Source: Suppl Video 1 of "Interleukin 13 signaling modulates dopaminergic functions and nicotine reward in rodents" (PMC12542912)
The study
The authors examine what the cytokine IL-13 does to dopamine neurons of the ventral tegmental area (VTA), using patch-clamp recording and calcium imaging in acute brain slices, and nicotine-intake tests in mice and rats.

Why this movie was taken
It accompanies the calcium imaging done alongside electrical recordings. A Cre-dependent AAV (hSyn-DIO-GCaMP6s) was injected into the VTA of DAT-Cre mice, so that the calcium indicator GCaMP6s (green, brighter when calcium rises) is restricted to dopamine neurons. About four weeks later, acute slices containing the VTA were imaged. Single panel; the label at top left reads "Baseline" and later "IL13" (recombinant mouse IL-13, 10 ng/mL, applied to the slice). The clock at top right runs from 00:00 to 05:01, apparently minutes:seconds. About 300 distinct frames, so probably about 1 s apart. No scale bar; the microscope is not stated in the main text.

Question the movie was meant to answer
Does the GCaMP6s signal of VTA dopamine neurons change when IL-13 is applied, and if so, how, when and in which cells?

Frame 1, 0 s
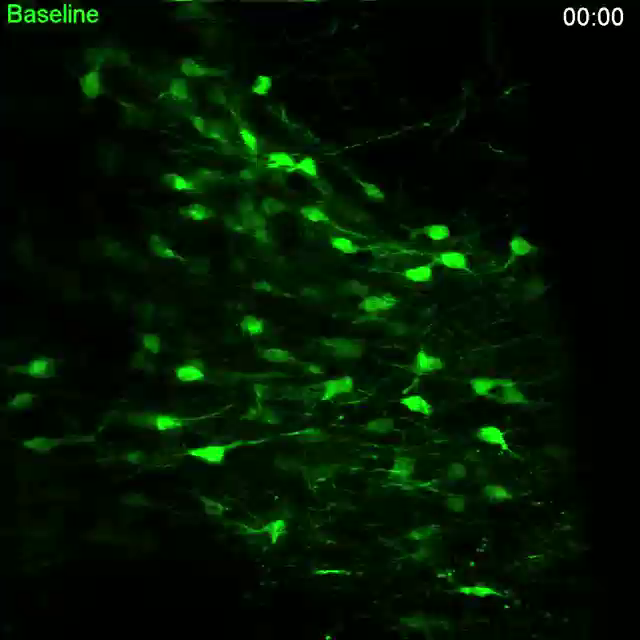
These are dopamine neurons of the ventral tegmental area, kept alive in an acute slice: GCaMP6s, restricted to DAT-expressing cells, fills several dozen somata and stretches of their long, sparsely branched dendrites. The GABA and glutamate neurons, glia and incoming axons around them are present but unlabelled. In slices, dopamine neurons typically pace themselves at about 1–5 Hz without synaptic drive. Sodium and L-type calcium channels carry the membrane toward threshold, and each spike admits calcium, so somatic calcium roughly follows firing rate. GCaMP6s is too slow to resolve each spike in regular pacing, and reports instead a sustained level with slower rises.

The experiment asks whether IL-13 shifts that level. Dopamine neurons are known to express the receptor subunit IL-13Rα1, classically coupled to JAK–STAT6; a change within seconds to minutes would probably need faster signalling to ion channels, or act indirectly through neighbouring cells.

At baseline, before IL-13, the neurons differ widely: some somata are intensely fluorescent, others barely visible. The bright ones may hold more calcium through faster pacing, but indicator expression and depth in the slice could produce the same spread. One frame cannot separate these, so each cell must serve as its own reference.

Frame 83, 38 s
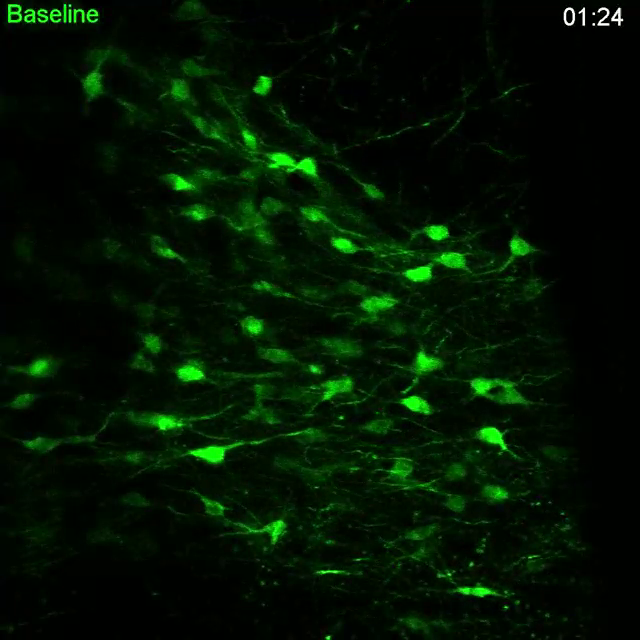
Before IL-13, the dopamine neurons hold a steady calcium level in most cell bodies but already show local calcium events: over the 84 s on the movie clock, nearly all somata keep their brightness and rank, and no rise spreads from cell to cell. This fits tonic pacing, in which calcium entry with each spike is balanced by pumps and exchangers, although GCaMP6s fluorescence alone cannot show that a given cell is firing. It also gives no hint of the widespread calcium overload expected in a failing slice.

Some neurites cycle while the somata stay level. A short horizontal neurite in the punctate region dips and refills about every 17–20 s, and a fine process beside a central multipolar soma lights sharply near 00:15 and 00:50, fading each time within about 20 s. Repeated fast rises in one place, out of step with each other, point to bouts of calcium entry, probably bursts.

A few somata dim, including a slender one just above the bright touching pair and one in the cluster toward the dark margin. They may be pacing more slowly, but bleaching or focus could do the same, and saturation would hide similar losses in the brightest cells. Any later fall under IL-13 must exceed this.

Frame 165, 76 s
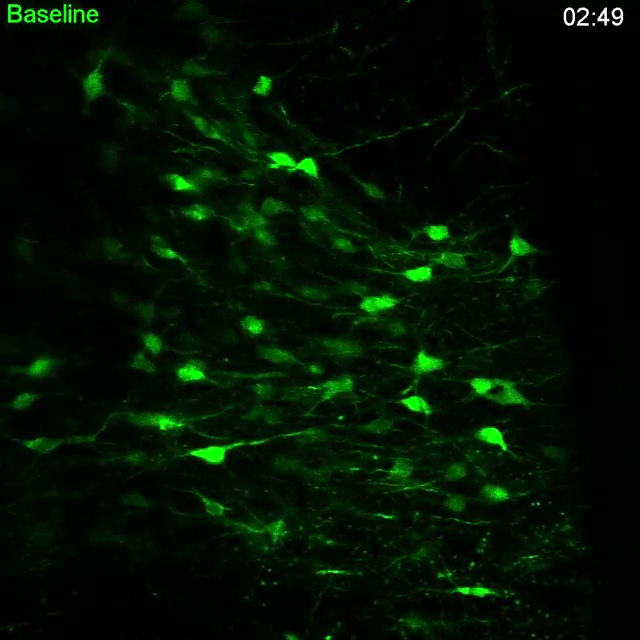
Before any IL-13, the dopamine neurons have split: most hold their calcium signal, while a minority lose much of theirs, and some of that minority still produce calcium bouts on the way down. The dimming neuron in the cluster near the dark margin falls to about half by 02:10, then partly recovers around 02:23 and dips again, while its two bright neighbours change little. A rounded soma nearby falls later and faster, mostly between 02:15 and 03:00, and the slender neuron above the touching pair drops to about a third. A small oval soma in the central field does the opposite first, swelling in signal to a peak near 01:54 before fading.

Uniform bleaching would not spare neighbours, stagger the losses or let a cell rebound. These cells may be slowing, or firing in irregular bouts between pauses, so that pumps and exchangers lower calcium in between; slices commonly contain silent dopamine neurons. Slow focal drift may add to the smooth declines, but not readily to the rebounds. The horizontal neurite in the punctate region keeps cycling about every 20 s, and the long process beside the touching pair brightens along much of its length around 02:20. The losses cannot be credited to IL-13, so only a change in their rate or pattern afterwards would be informative.

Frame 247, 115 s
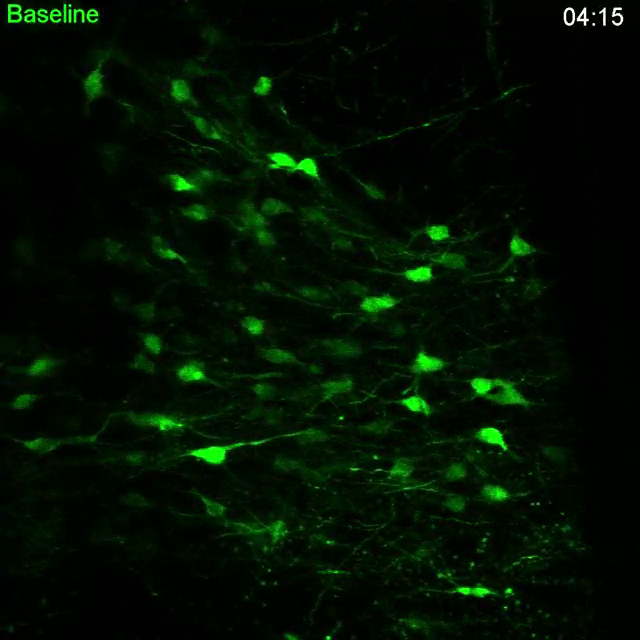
Still without IL-13, most of the brightly labelled dopamine neurons hold their calcium level, while a few cells and neurites show clear, separate calcium transients. A neuron well above the touching pair, which had dimmed, lights up from about 03:17 to 03:31 along with the process leaving its soma, then sinks back over the next 40 s. The previously dimming cluster neuron rebounds near 02:58 and again near 04:00. In the punctate region a varicosity beside the horizontal spindle-shaped profile jumps about sixfold near 04:00 and decays over the following minute. None of this spreads to neighbours.

A rise within seconds and a fall over tens of seconds, in place, fits a bout of firing followed by calcium extrusion. The long process beside the touching pair behaves similarly: its stretch near the somata peaks at 03:20 and fades, and its distal part rises again at 04:00 as one unit, while a spot on a neighbouring process stays steady. Local dendritic calcium entry explains this better than a slowly shifting focal plane, which would not make a process come and go.

Slow dimming continues in weaker cells, including the two small somata below the touching pair and the small oval one in the central field. That part could be slower pacing, bleaching or focus.

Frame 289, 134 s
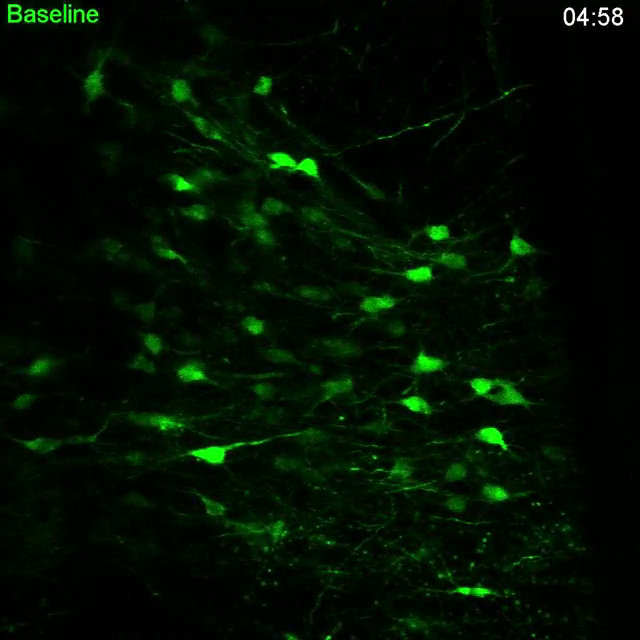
Before IL-13, most of these dopamine neurons still hold their calcium signal, with the touching pair and the large somata toward the dark margin staying bright through 04:58. This fits balanced calcium entry and clearance, probably during tonic pacing, with no shared transient to suggest synchronous bursting. An oval soma in the central field fades by about a third, and over the whole baseline the typical soma has lost nearly a quarter of its signal, so decline under IL-13 will start from a falling trend.

Calcium keeps pulsing in thin processes. The fine branch beside the long process is not newly emerging: it has waxed and waned about every 30 s through most of the baseline. The horizontal neurite in the punctate region still cycles every 20 s or so, with deeper dips than at the start, and other short stretches there flash once near 04:23–04:33 before fading. Each keeps its own timing, which argues against tissue movement; thin processes have little volume to buffer calcium, so modest entry through voltage-gated channels or NMDA receptors could be enough.

With baseline filling almost the whole clock, the IL-13 epoch may be a separate recording, hiding the response's onset and making refocusing a confound.

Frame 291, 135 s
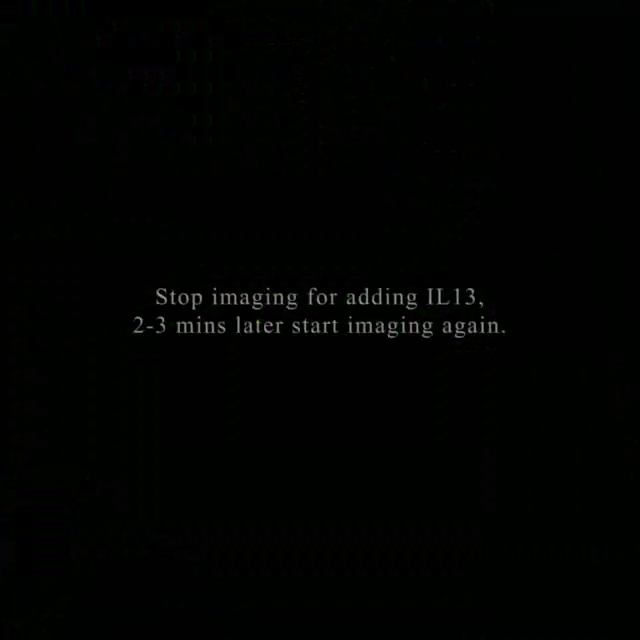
The dopamine neurons now go unobserved while IL-13 reaches them. The blank frame is not a loss of calcium: its caption says imaging stopped for IL-13 to be added and resumed 2–3 min later. This confirms the earlier suspicion of two separate recordings, so the movie cannot show the response's onset or any brief first transient.

During the gap, IL-13, a protein of roughly 12 kDa, must mix into the bath and diffuse between cells, probably reaching superficial neurons within a minute or two and deeper ones later. Receptor binding can activate JAK kinases within minutes, enough time to modify channels or other signalling proteins, whereas STAT6-driven changes in gene expression would usually take longer.

When imaging resumes, a new brightness level alone would be ambiguous, since unlit cells may partly recover from bleaching and the slice may shift or be refocused. More convincing would be somata changing while neighbours and dendrites in the same plane do not.

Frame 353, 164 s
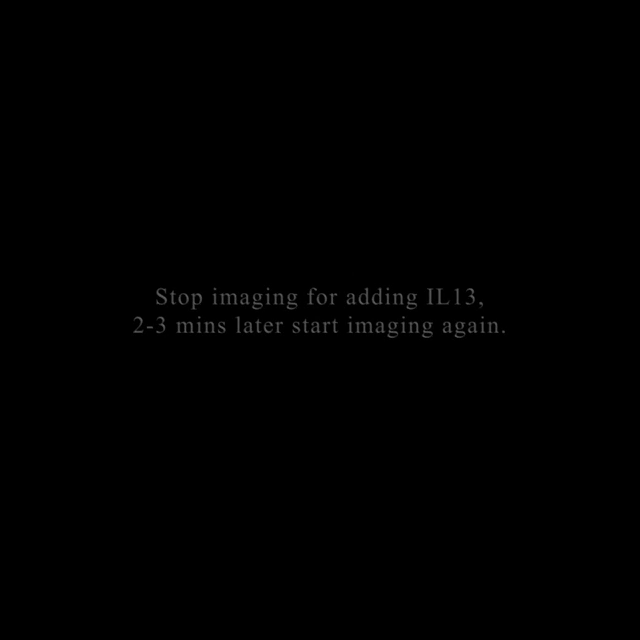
The dopamine neurons remain unobserved: only the notice about adding IL-13 is shown, now fading, so nothing can be said about their calcium. The 29 s of movie time here stand for a break of 2–3 min in the experiment.

At 10 ng/mL, IL-13 is a little under 1 nM. In other cells, IL-13Rα1 alone binds it weakly, and pairing with IL-4Rα raises the affinity enough for this dose to occupy many receptors. Any direct response may therefore depend on which dopamine neurons carry both subunits, and could differ from cell to cell even with even delivery.

My earlier statement that the movie cannot show the response's onset was too strong: an early onset is lost, but a slow one, or one in deeper neurons reached late by IL-13, could still begin after imaging resumes.

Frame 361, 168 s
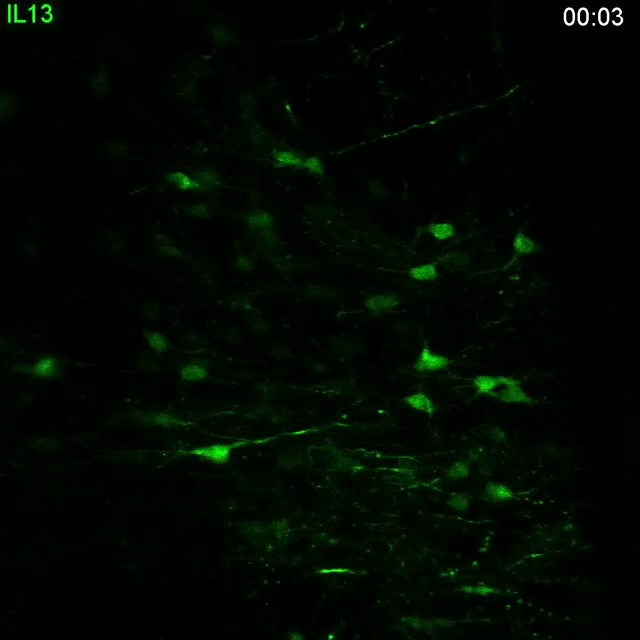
After 2–3 min with IL-13, the dopamine neurons return with far less GCaMP6s signal than they had at the end of baseline. Across 53 somata the typical cell keeps about 40% of its signal, nearly all are lower, and about two-thirds have lost more than half. This drop across the gap is larger than the loss over the whole five-minute baseline. It is also uneven: the cells farthest from the punctate region, and a bright soma with a tail near the dark margin, have virtually disappeared, whereas the triangular soma and the lower neuron with the long dendrite keep about two-thirds or more. The touching pair, saturated before, now shows dim, uneven cell bodies.

Lower calcium from slower or halted pacing would produce this, and differing receptor levels could make it patchy. A simple change in detector settings would scale everything alike, yet some small neurite profiles in the lower field are almost as bright as before. A change of focal depth remains the strongest rival: the field has shifted slightly sideways and some fine processes have been replaced by others.

The clock has restarted, confirming a second recording. The safest test now is whether individual neurons change from this new starting level.

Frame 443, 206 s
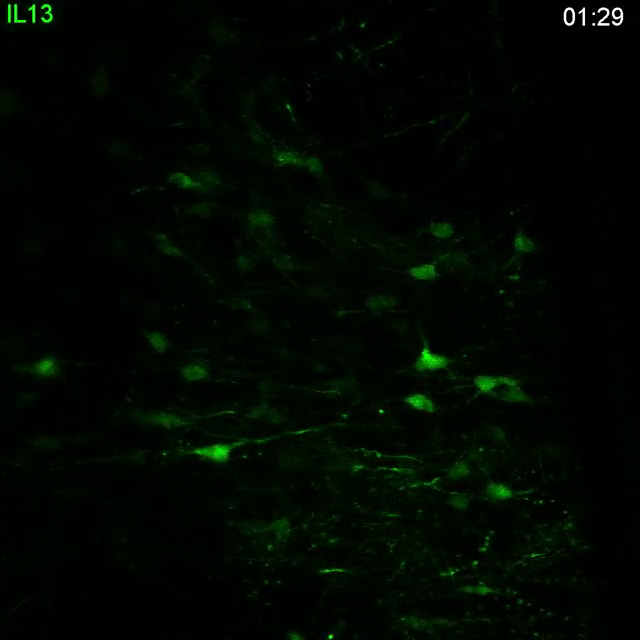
Roughly four minutes into IL-13, the dopamine neurons are diverging from their reduced level, with slow losses in several cells and calcium rises in a few. The rounded soma uppermost among those near the dark margin falls by more than half by 01:29, and the soma at that margin and the oval one in the central field also dim. The lower neuron with the long dendrite holds most of its signal.

Two neurons gain calcium. A soma with a thick process, just above the punctate region, lights up from about 00:43 to 00:55 and is back down by 01:05. The triangular soma, level for over a minute, steps up by about a quarter between 01:18 and 01:25 together with its ascending dendrite, and stays up. Soma and dendrite rising at once in one cell while neighbours do not points to resumed or faster firing rather than focus. IL-13 has therefore not switched off excitability in every neuron.

The horizontal neurite in the punctate region still pulses, but with longer intervals and deeper falls than at baseline, as if its bouts are being spaced out; a second neurite there fires three separate flashes. The slow losses resemble the pre-IL-13 ones, so neither they nor these events can yet be attributed to the cytokine.

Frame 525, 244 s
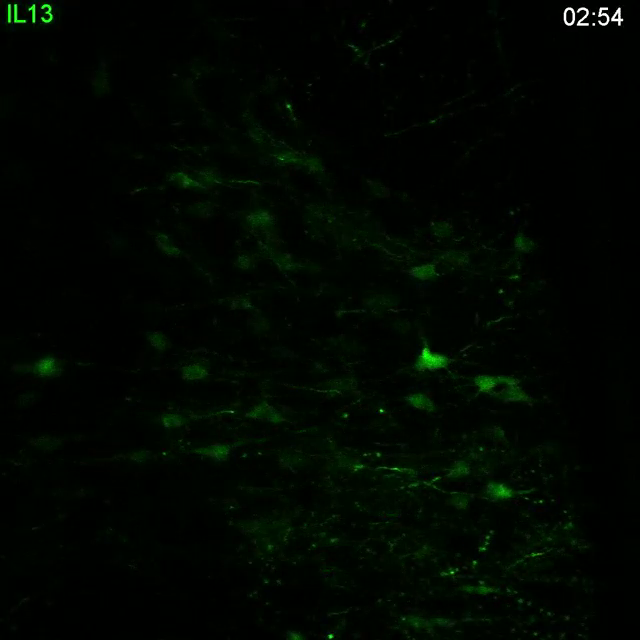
About five to six minutes into IL-13, more dopamine neurons are losing calcium signal, though still not together. The lower neuron, which had mostly held, falls to about a third of its level over this interval, steadily from 01:40 onward, and its long dendrite fades with it. The oval soma below the triangular one loses about half, and the rounded soma uppermost near the dark margin and its neighbour at that margin dim further, while the triangular soma keeps its raised level.

Soma and dendrite falling together could mean slower pacing, with extrusion outpacing calcium entry. A cell leaving focus would look similar, and a triangular soma in the central field brightens slightly as this neuron dims, so some change of depth cannot be excluded.

One neuron behaves differently. A spindle-shaped cell below the lower neuron, invisible at 01:29, lights up with its neurites by 01:43, weakens by 01:56 and is almost gone by 02:13, while nearby somata barely change. It stands where a neuron was plainly visible through baseline, so it is probably a cell that had gone quiet and briefly fired again. The horizontal neurite in the punctate region peaks at 02:10 and then falls dark, its pauses now much longer than its 20 s baseline cycle. One burst and one slowing neurite cannot establish an effect of IL-13.

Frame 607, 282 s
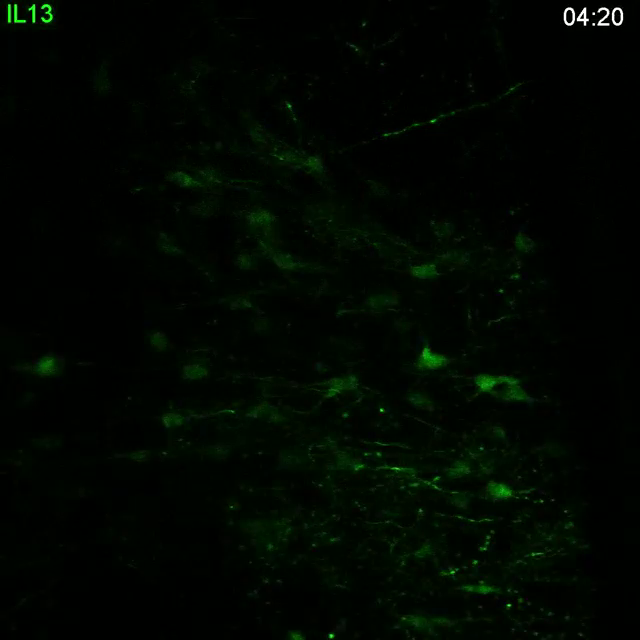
Around five to seven minutes into IL-13, calcium activity in these dopamine neurons is intermittent and local, over a slow patchy decline. The lower neuron, reduced at 02:54 to a spindle with neurites on both sides, finishes its fade and is barely visible by 03:15. The triangular soma loses about a third, and the oval one below it about half.

Against this, two cells switch up. The long beaded process, faint for over a minute, more than doubles its signal within a few seconds near 03:00 along its distal length and stays raised. A central multipolar neuron, flat for over four minutes of this recording, begins to rise at about 04:07 and nearly doubles by 04:20, its dendrites appearing with it, while adjacent somata do not change. Abrupt onset confined to one cell fits renewed firing better than drift, which moves the field only slowly.

Two neurites in the punctate region go opposite ways. One flashes at 03:04 and again at 04:03, having flashed only twice in the whole baseline; the horizontal one, once cycling every 20 s, now flashes at 03:23 and falls dark for the rest of the interval. So pauses lengthen in one process while another becomes more active, and there is no population-wide surge or complete silencing. Without a control these shifts cannot be credited to IL-13.

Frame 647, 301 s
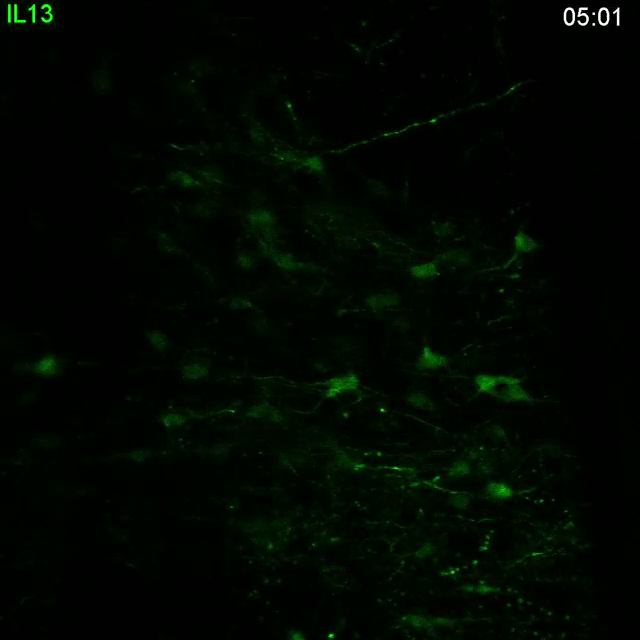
About seven to eight minutes into IL-13, the dopamine neurons remain mostly dim, with isolated cells and neurites regaining calcium. The horizontal neurite in the punctate region, dark at 04:26, flares by 04:34, fades through 04:47 and is nearly gone by 04:55; this is the same process that cycled every 20 s or so before IL-13, and its bouts are now about 70 s apart. The rapid rise and slower fall fit calcium entry during a burst, then clearance.

Three somata are gaining. The central multipolar neuron keeps climbing with its dendrites to about three times its earlier level. The long process regains its stretch toward the touching pair, whose nearer soma brightens modestly with it. The neuron at the dark margin, flat until 04:53, doubles by 05:01 with its dendrite, but the recording ends before this can be followed. The triangular soma keeps dimming.

Taken together, somatic calcium under IL-13 is far below baseline, most of the loss having occurred during the unrecorded gap and a further quarter since in the typical cell. This fits reduced pacing in many neurons, with some still able to fire in bouts. It is not a synchronous excitation, nor complete silencing. Focus and bleaching may contribute, so cell-by-cell traces against a vehicle control are needed.

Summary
VTA dopamine neurons typically pace spontaneously in slices. Spikes admit calcium and pumps and exchangers remove it, so GCaMP6s roughly tracks sustained activity without proving firing. Before IL-13 (clock 00:00–04:58), most bright somata stayed bright, while a minority faded at different times; the typical soma lost nearly a quarter. Several neurites and a few somata produced repeated calcium transients, each with its own timing. Imaging then stopped for 2–3 min while IL-13 was added.

When imaging resumed, the typical soma held only about 40% of its late-baseline signal and nearly all were lower. Cells farthest from the punctate region had virtually disappeared. The typical soma lost a further quarter over the next five minutes: the lower neuron with the long dendrite faded from 01:40 and was gone by about 03:30. Some cells went the other way: the triangular soma stepped up near 01:20, a spindle-shaped neuron lit briefly around 01:43, and a central multipolar neuron rose from 04:07. No wave or synchronous rise appeared. Slower pacing could explain the dimming, but bleaching and a change of focal depth could contribute.

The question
The movie answers this partly. Somatic GCaMP6s signal is lower in almost all measured dopamine neurons with IL-13 present: compare baseline 04:58 with IL-13 00:03. This direction fits reduced activity, to different degrees in different cells. The main fall lies in the unrecorded gap, so its timing is unknown. The paper's companion recording helps separate the causes. There, breaks of the same stated length for adding nicotine, for IL-13 after nicotine, and for washout left typical somata about level or brighter, so a break alone need not cause such a fall, although IL-13 did not produce this step either. Within recordings, however, somata there faded by roughly 35–45% under nicotine, IL-13 and washout alike, so the slow decline seen here after 00:03 is not specific to IL-13. Attributing the step to IL-13 still requires focus-controlled traces, repeats, a vehicle control and washout of IL-13 alone.

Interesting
One horizontal neurite in the punctate region cycled about every 20 s before IL-13; its bouts then spread to about 30–40 s and finally to about 70 s, with dark pauses between. Timing of transients is less sensitive to bleaching or focus than brightness is, so this may be the cleanest sign of slowing. I am confident of the slowing in this process, but not that IL-13 caused it: the dips were already deepening late in baseline, and a second neurite nearby changed from two flashes to six. Interval counts across many processes, with vehicle, would decide.

A spindle-shaped neuron, visible throughout baseline but dark after the gap, lit with its neurites at IL-13 01:35–01:43 and was almost gone by 02:13. Its brief return suggests that it was still in the field and had gone quiet, rather than moved out of focus. I am moderately confident of this reading. Cell-attached recording during imaging would test it.

A neuron near the dark margin shows a dark centre at baseline 04:15 and IL-13 05:01, while other somata appear filled. The indicator may be excluded from its nucleus; filled nuclei elsewhere can signal overexpression and altered calcium handling. My confidence is low, because this could be a gap between two cells, and the two sides differ in brightness after IL-13. A nuclear stain and a z-stack would decide.

